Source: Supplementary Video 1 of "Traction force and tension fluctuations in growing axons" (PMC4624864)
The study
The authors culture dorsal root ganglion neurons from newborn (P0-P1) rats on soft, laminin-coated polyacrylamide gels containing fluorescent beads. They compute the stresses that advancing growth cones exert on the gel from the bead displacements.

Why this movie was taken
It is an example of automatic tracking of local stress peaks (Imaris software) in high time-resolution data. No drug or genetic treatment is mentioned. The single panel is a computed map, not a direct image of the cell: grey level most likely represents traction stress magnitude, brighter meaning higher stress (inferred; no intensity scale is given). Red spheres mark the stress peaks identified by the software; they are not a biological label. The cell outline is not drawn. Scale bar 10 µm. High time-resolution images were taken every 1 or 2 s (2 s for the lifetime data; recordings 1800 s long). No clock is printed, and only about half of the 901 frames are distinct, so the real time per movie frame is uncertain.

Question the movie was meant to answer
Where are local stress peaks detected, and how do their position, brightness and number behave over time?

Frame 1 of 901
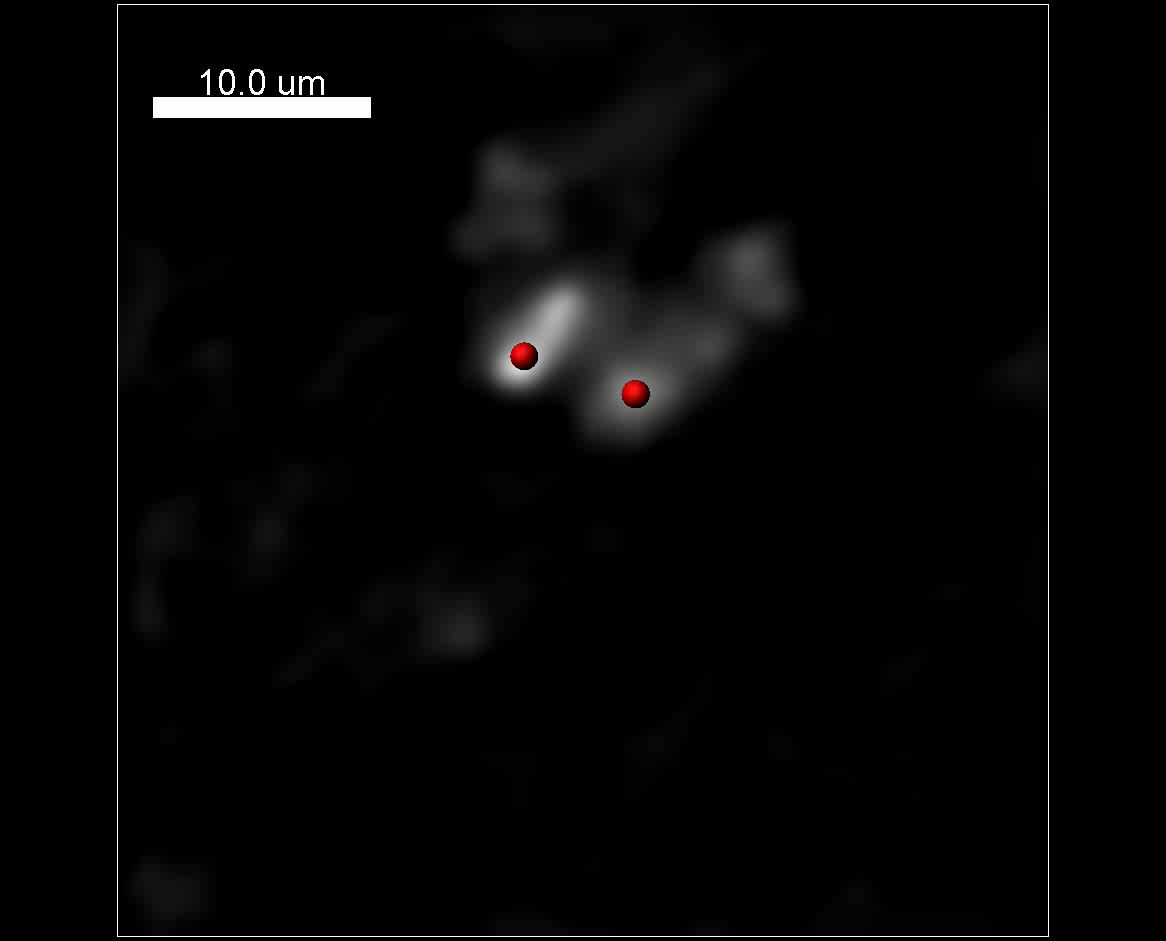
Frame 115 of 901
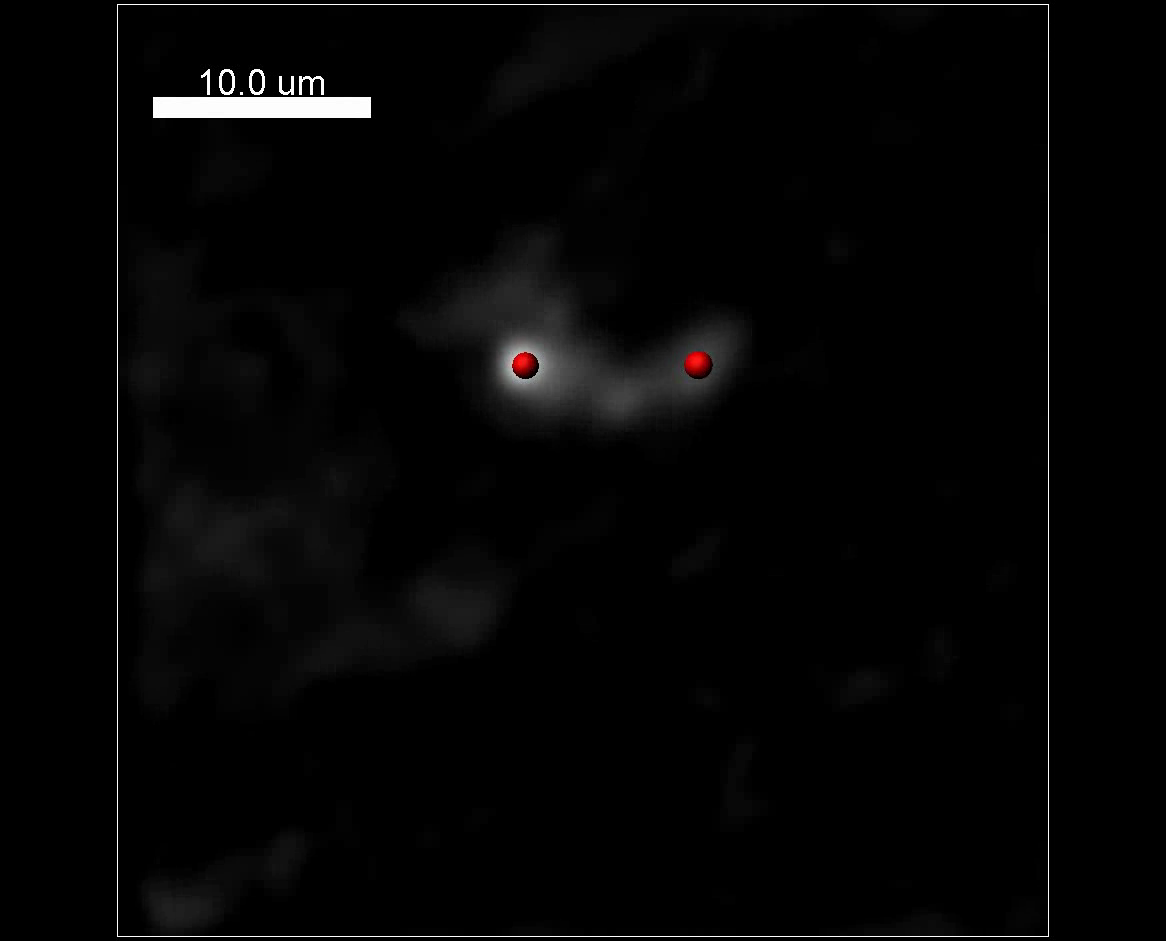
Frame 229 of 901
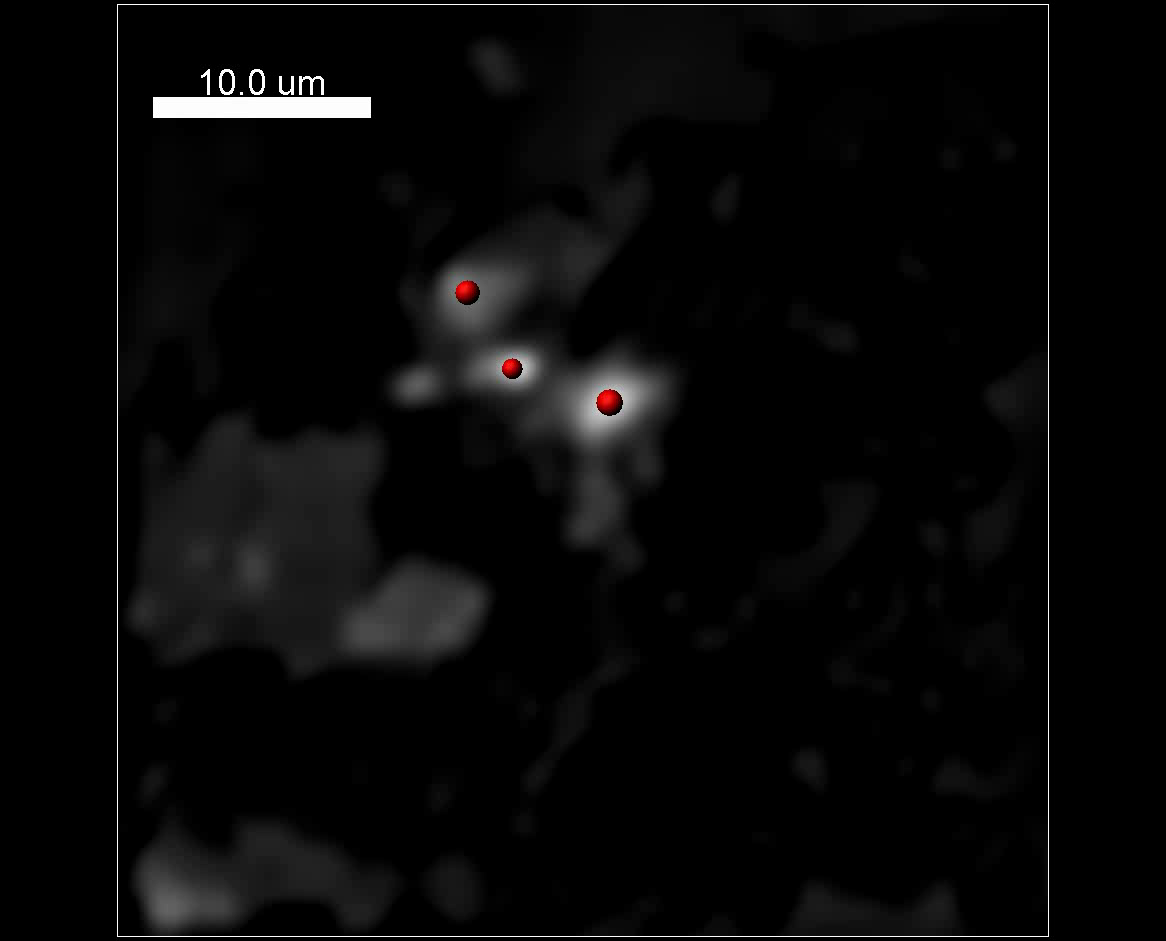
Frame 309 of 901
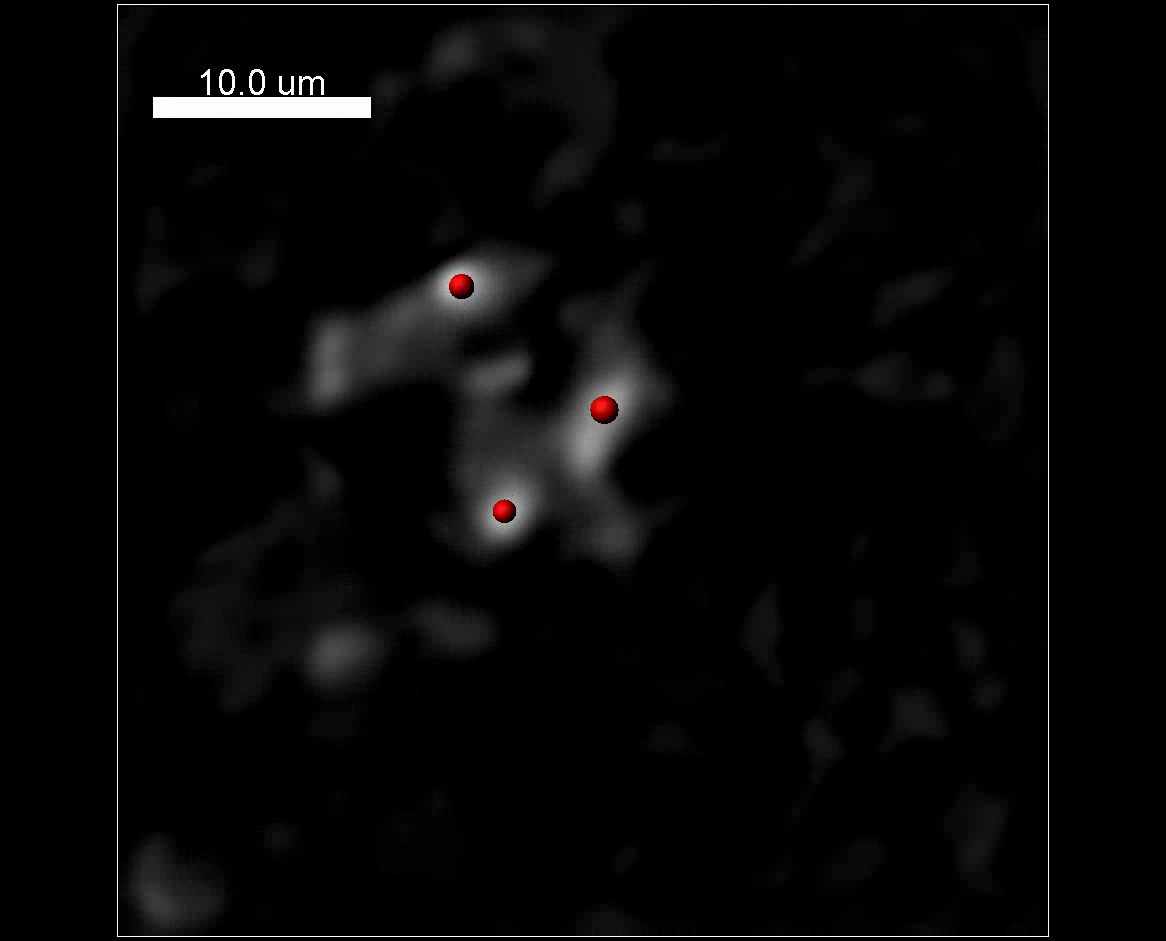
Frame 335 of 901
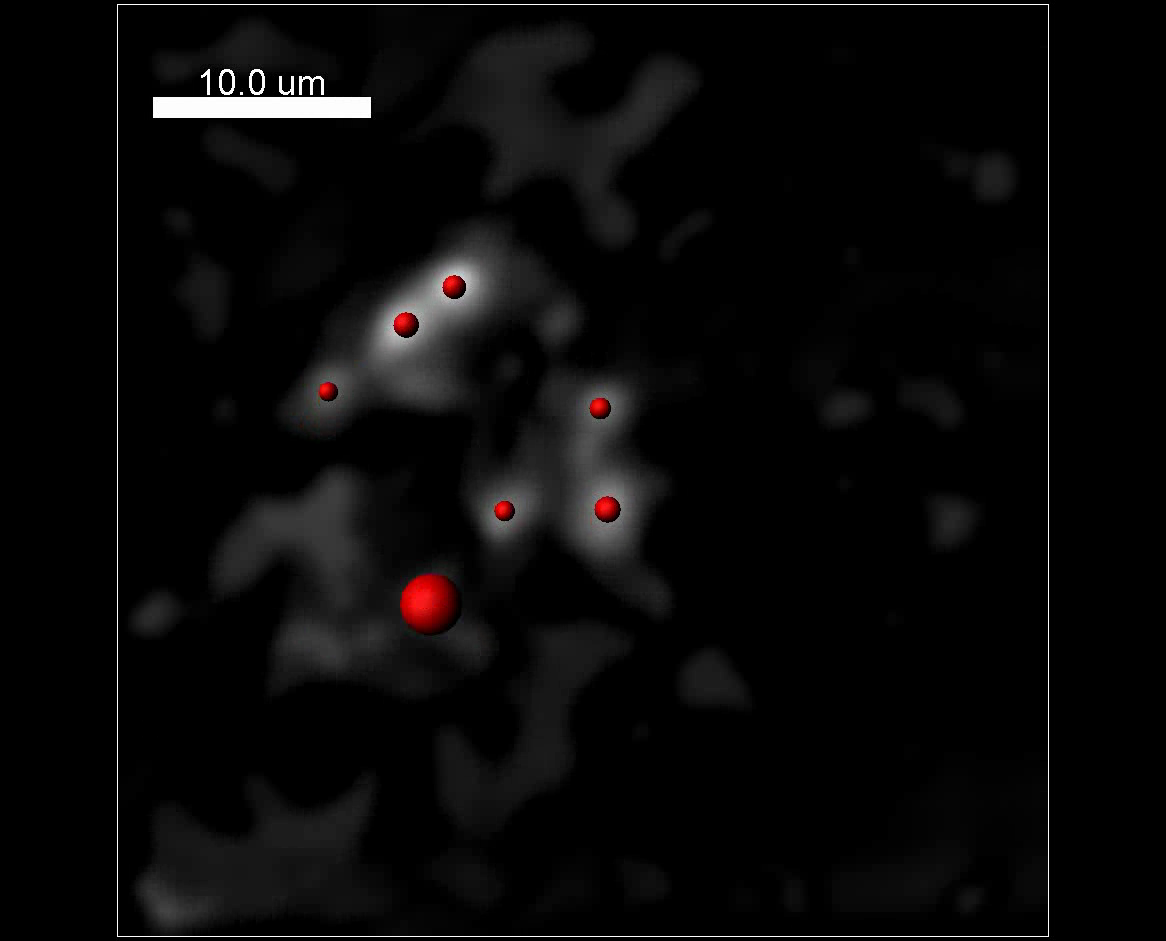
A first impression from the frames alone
Weak stress recurs at the future dominant site more than 200 movie frames before it takes over. Seen: a small faint focus is present at frame 1 and recurs near the same place at about 115, 129, 232 and 258, inside a wider dim area on the side toward which the marked pull later moves. The two-lobed site that dominates from about 489 sits there. The notes called early distant signal mostly noise and described weak-before-strong only over short intervals. Established: filopodia and thin veils can exert small forces ahead of the main traction zone. Inference: a weak outlying contact may survive and later be reinforced, so the future path is partly marked in advance. The main alternative is a fixed local error from bead density or the reference image, which would also recur in place.

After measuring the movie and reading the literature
Faint early stress is likely a computation artefact
Faint force spots do appear early in this movie where a growing nerve tip later pulls hard, but the 'no-force' reference was an average over time that can create such echoes, so the spots cannot be taken as early footholds and their true cause is untested.

A growth cone pulls on its gel through adhesions that come and go. The first reader saw a faint stress spot ahead of the working site, where the strongest pull later appeared, and asked whether a weak contact marks the future path.

What decides between a contact and an artefact cannot be measured here: the movie has no force direction, cell outline, raw beads or cell-free reference, and the only other movie has no stress map. The one further test I could run, whether the dim signal fades specifically before the strong pull, came out negative: 0 of 6 sites stands out below the 5% level against 61 other dim places.

The spot itself is real in the pixels. It reads grey 10-38 where controls read about 0-2, and lies 12-15 µm from the first dominant site. Of nine later peak sites far from the early cell, six show clear early signal and three show weaker signal. Three of six outlying early maxima fall within about 0.3 µm of later red marks; three have no later mark. Early and late maps agree outside the active zone (rho 0.78, shifted maps at most 0.37).

Reinforcement of a surviving contact is poorly supported. The dim level falls to 6% at A, 16% at C and near zero at L before the strong pull, and the strong peak at B travels in from the growth cone side.

The method supplies an ordinary alternative. The unstressed reference is the median of the bead images over time. If taken from this 1800 s recording, it would hold part of any long-lasting later pull, and relaxed early gel would show a dim opposite stress in the same place. Early signal at the nine sites does rise with later marked time (rho 0.83), although neighbouring sites are not independent and a pixel-wise version gave only 0.10. A simulation without early force produced a dim echo at B and C, 3-9% of frame maximum, but several times too weak and almost absent at L. Drift, creep or edge errors probably make the wide left patch and may contribute at the sites.

I put a reference echo at about 50%, another map error at 30%, and real early contacts, surviving or remade, together at about 20%. This concerns one cell. The text and all nine figures do not treat the question, and the searches found no close precedent. Recomputing the stress from raw beads with a cell-free reference would settle it: an echo should vanish, and in the present maps should point opposite to the later pull.

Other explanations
1. Other map error (drift, gel creep, edge effect, bead density, a neighbour at the left border), about 30%. For: the left edge and corner are dim, with no later red marks; most placebo points lie in the left patch and fade on similar dates; log levels at all places co-vary at 0.23-0.69, partly shared display scaling. Against: close match of 3 early maxima to later sites and the 0.78 map correlation.
2. Real weak contact later reinforced (first reader), about 12%. For: early excess on the future path; the rho of 0.83 would also fit contacts that last longer; the software marks A, B and C before B dominates. Against: level falls to 0.06 at A, 0.16 at C and 0.00 at L before takeover, so survival is not seen there, and the strong peak at B moves in rather than growing in place.
3. Weak contact released and later remade at the same places, about 8%. Not excluded; no cell outline.
4. Display scaling alone: rejected as the cause of the spots, because controls stay near zero; it limits every comparison across frames.

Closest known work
Nearest opened: PMC4624864 (source). Same movie; it states the median reference and reports peaks forming and dissolving. Left as new: only the check that early dim stress coincides with later sites in this one movie, and that the reference could produce it.
PMC4493769 (opened, matching passages): review of growth cone traction and adhesion; no early stress at a future site in those passages.
PMC13335583 (opened by keyword, no match; abstract opening): a method said to resolve the stress-free reference and pre-stress; same concern, different system.
Not opened, abstract opening only: PMC2034605 (a filopodium exerts at most about 3 pN, optical tweezers); PMC5056408 (reference-free traction microscopy).
Six searches found no report of either effect; a seventh, for the authors' 2012 paper, did not find it.

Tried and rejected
The fade before takeover was my main argument in the first version. Tested against 61 never-strong dim places it is not specific (also 5 hand-picked places), so it no longer supports the echo. With the software's first mark as the event, only 2 of 14 sites averaged below 0.9 of baseline in the preceding 60 frames. Pixel-wise dip statistics are also set aside. Frame-to-frame common mode was absent except between B and C (0.46). Pixel-wise early level versus occupancy gave rho 0.10, against 0.83 at the 9-site level. The simulation was run once, untuned, with assumed force directions. The first loading script ran out of memory; the scale bar dominated maxima in a check and was masked in later measurements.

